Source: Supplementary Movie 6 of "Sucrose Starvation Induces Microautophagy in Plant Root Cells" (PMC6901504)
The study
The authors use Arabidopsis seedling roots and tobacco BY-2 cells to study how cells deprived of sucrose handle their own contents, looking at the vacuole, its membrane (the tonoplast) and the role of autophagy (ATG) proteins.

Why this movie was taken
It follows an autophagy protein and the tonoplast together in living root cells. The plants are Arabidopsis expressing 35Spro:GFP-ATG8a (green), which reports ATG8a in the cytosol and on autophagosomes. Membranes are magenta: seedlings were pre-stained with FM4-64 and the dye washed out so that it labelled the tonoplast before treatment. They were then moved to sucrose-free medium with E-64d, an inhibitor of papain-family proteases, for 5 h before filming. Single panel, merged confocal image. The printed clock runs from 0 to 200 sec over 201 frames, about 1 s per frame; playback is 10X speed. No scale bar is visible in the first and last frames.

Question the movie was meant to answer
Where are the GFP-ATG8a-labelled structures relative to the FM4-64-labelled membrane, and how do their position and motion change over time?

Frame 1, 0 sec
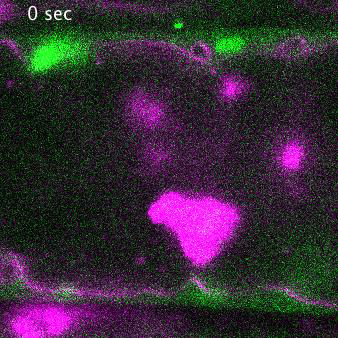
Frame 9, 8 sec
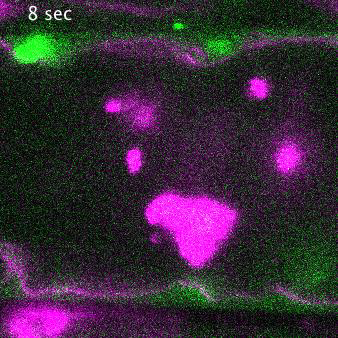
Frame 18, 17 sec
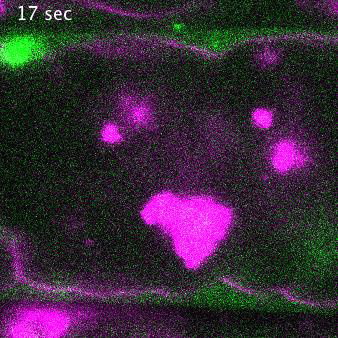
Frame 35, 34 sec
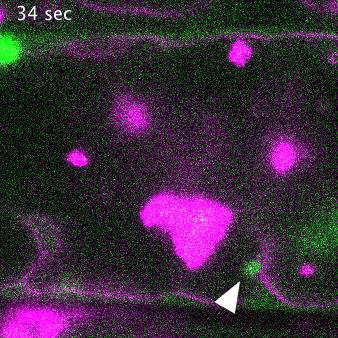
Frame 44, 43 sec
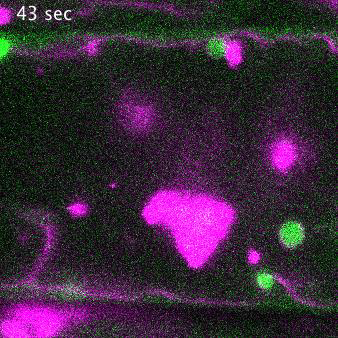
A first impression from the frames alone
Three slow FM4-64 bodies shift together and keep their spacing while small bodies wander freely. Seen: the large mass and the FM4-64 body well separated from it keep an almost constant distance for 200 sec. The hazy third body follows less exactly. All drift slightly one way by about 22-34 sec, go clearly the other way until about 120 sec, and then come back by 142 sec. The large mass never rotates or changes outline. Over the same time, small FM4-64 bodies and ATG8a spheres move independently by many diameters. The FM4-64 mass in the neighbouring cell does not follow this back-and-forth, so stage drift alone is a poor explanation. The notes called the mass nearly stationary and did not report this coupling. Known: unattached bodies in a fluid should diffuse and rotate independently, although large ones do so slowly. Inference: the bodies may be attached to one unseen structure, such as a tonoplast sheet, a strand or the vacuole floor just outside the section. The vacuole would then hold a tethered population and a free population of membrane bodies. A slow bulk movement of the sap is the main alternative.

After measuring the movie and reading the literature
Three vacuole blobs are probably one big clump
In one starved root cell, three bright membrane blobs inside the vacuole drift back and forth together along the cell while small vesicles jiggle freely, most likely because the blobs are parts of one large, restrained vesicle clump crossing the imaged slice.

The evidence is one cell, one movie and one out-and-back swing, with no z-stack, so whether the bodies are physically joined is untested.

The first reader saw that a wedge-shaped FM4-64 mass, a far body and a hazier body keep their spacing while small vesicles roam. Tracking confirms this along the cell's long axis for 3 of 3 bodies: left by 7-10 px, right to +15 to +20 px by 115-120 s, and back by about 142 s, with correlations of 0.98 and 0.89 to the mass. Second-to-second x jitter is also shared by mass and far body (r = 0.68 at zero offset, near zero at 5-20 s). Across the cell it is not (r = 0.11), and the spacing flexes by 12 px, so the set is not one rigid solid. Neighbouring-cell texture does not follow the swing (slope -0.03), which argues against stage drift; movement of this cell alone is less well excluded.

The small FM4-64 bodies give an internal ruler for free diffusion. They step about 8 px per second, the large bodies about 0.7, where size alone predicts 4-6. Independent bodies would have separated by about 30 px over 20 s; 2.6 px is measured. The large bodies are restrained.

What joins them? The reader proposed an unseen sheet or strand. A plainer answer is favoured. FM4-64 haze between the bodies moves with them, slope 0.92-0.95 in three patches. One lobed aggregate, mostly outside the section, would look like this, and the paper shows an arch of vesicles at 10 h, a roughly 8 um aggregate in 3D and a branched aggregate on strands. Against it, Supplementary Figure 7 shows a vacuole with one large and two apparently separate smaller bodies, and the unshared cross-axis jitter would also suit bodies on a soft sheet. I put one aggregate at 62% and a shared sheet at 25%.

Tonoplast folds reach the mass at about 75-86 s, and its main rightward movement starts at about 85 s. This is one event. Earlier swings happen without that strand, and the return happens with membrane still touching, so pulling is only a possibility.

The nearest known work is the source paper, which already reports large aggregates closely associated with strands and Brownian small bodies. Its figures from this movie leave out the other two bodies. What is left as new is a measured coupling in one cell. The movement is real; 'several tethered bodies' probably over-counts one held aggregate. A z-stack would settle it.

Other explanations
1. Separate bodies on one moving tonoplast sheet, strand or vacuole floor (the reader's idea), about 25%. For: tonoplast folds touch the mass; separate bodies occur; unshared y jitter and flexing suit bodies on a soft sheet; the haze could itself be a FM4-64 sheet. Against: no shared membrane is resolved.
2. Slow bulk flow of sap, about 5%. Against: it would not give shared 1 s jitter (r = 0.60 for 1 s steps) or suppress relative diffusion. The direct test with free spots was underpowered: +1.3 +/- 1.6 px/s against mass -0.96 at 122-142 s; -1.1 +/- 1.9 against +0.59 at 85-115 s.
3. Stage, scan or whole-cell movement, about 5%. Against: neighbour slope -0.03. Not fully excluded: this cell's walls have no fixed x landmark, and shared jitter in x but not y is also what line-scan or cell-axis jitter could give; the neighbour control does not test 1 s jitter.
4. Independent diffusion, under 1%.
5. Locally gelled sap, about 2%: free bodies pass close by with large steps.

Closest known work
Nearest: PMC6901504 (source, opened in passages): same aggregates, strand association and Brownian small bodies. Left as new: only the measured x coupling of three in-section bodies and their haze, in one cell. PMC4411111 (opened in passages): strands, sheets and bulbs in Arabidopsis vacuoles are highly mobile and bulbs attach to tonoplast or strands; no E-64d aggregates or coupled tracks in the passages read. Abstract openings only: PMC1190192 (3D tonoplast architecture), PMC5387179 (anthocyanic vacuolar inclusions). Yamada 2005, Moriyasu and Ohsumi 1996 and Inoue 2006 known only through the source's citations.

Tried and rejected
Neighbour bright-mass edge by threshold jumps when haze crosses threshold (64-74 s and around 165 s). Green lower band and upper-neighbour gap gave no reliable x shift. Free-spot flow test underpowered; free steps are gated at 40 px, so mobility is underestimated. Hazy-body track is smoothed in time, so it was left out of the fast-jitter test. First haze tracking included failed fits (r = 0.85, 0.69); repeated with clean fits in a check. The haze reference is aligned to the mass, which can favour agreement; the unaligned reference gave 0.89 and 0.85. Glare test: haze is asymmetric around the mass, which argues against simple glare from the mass, but glare from several bright bodies is not excluded. Movie 3 lobe tracking not used.

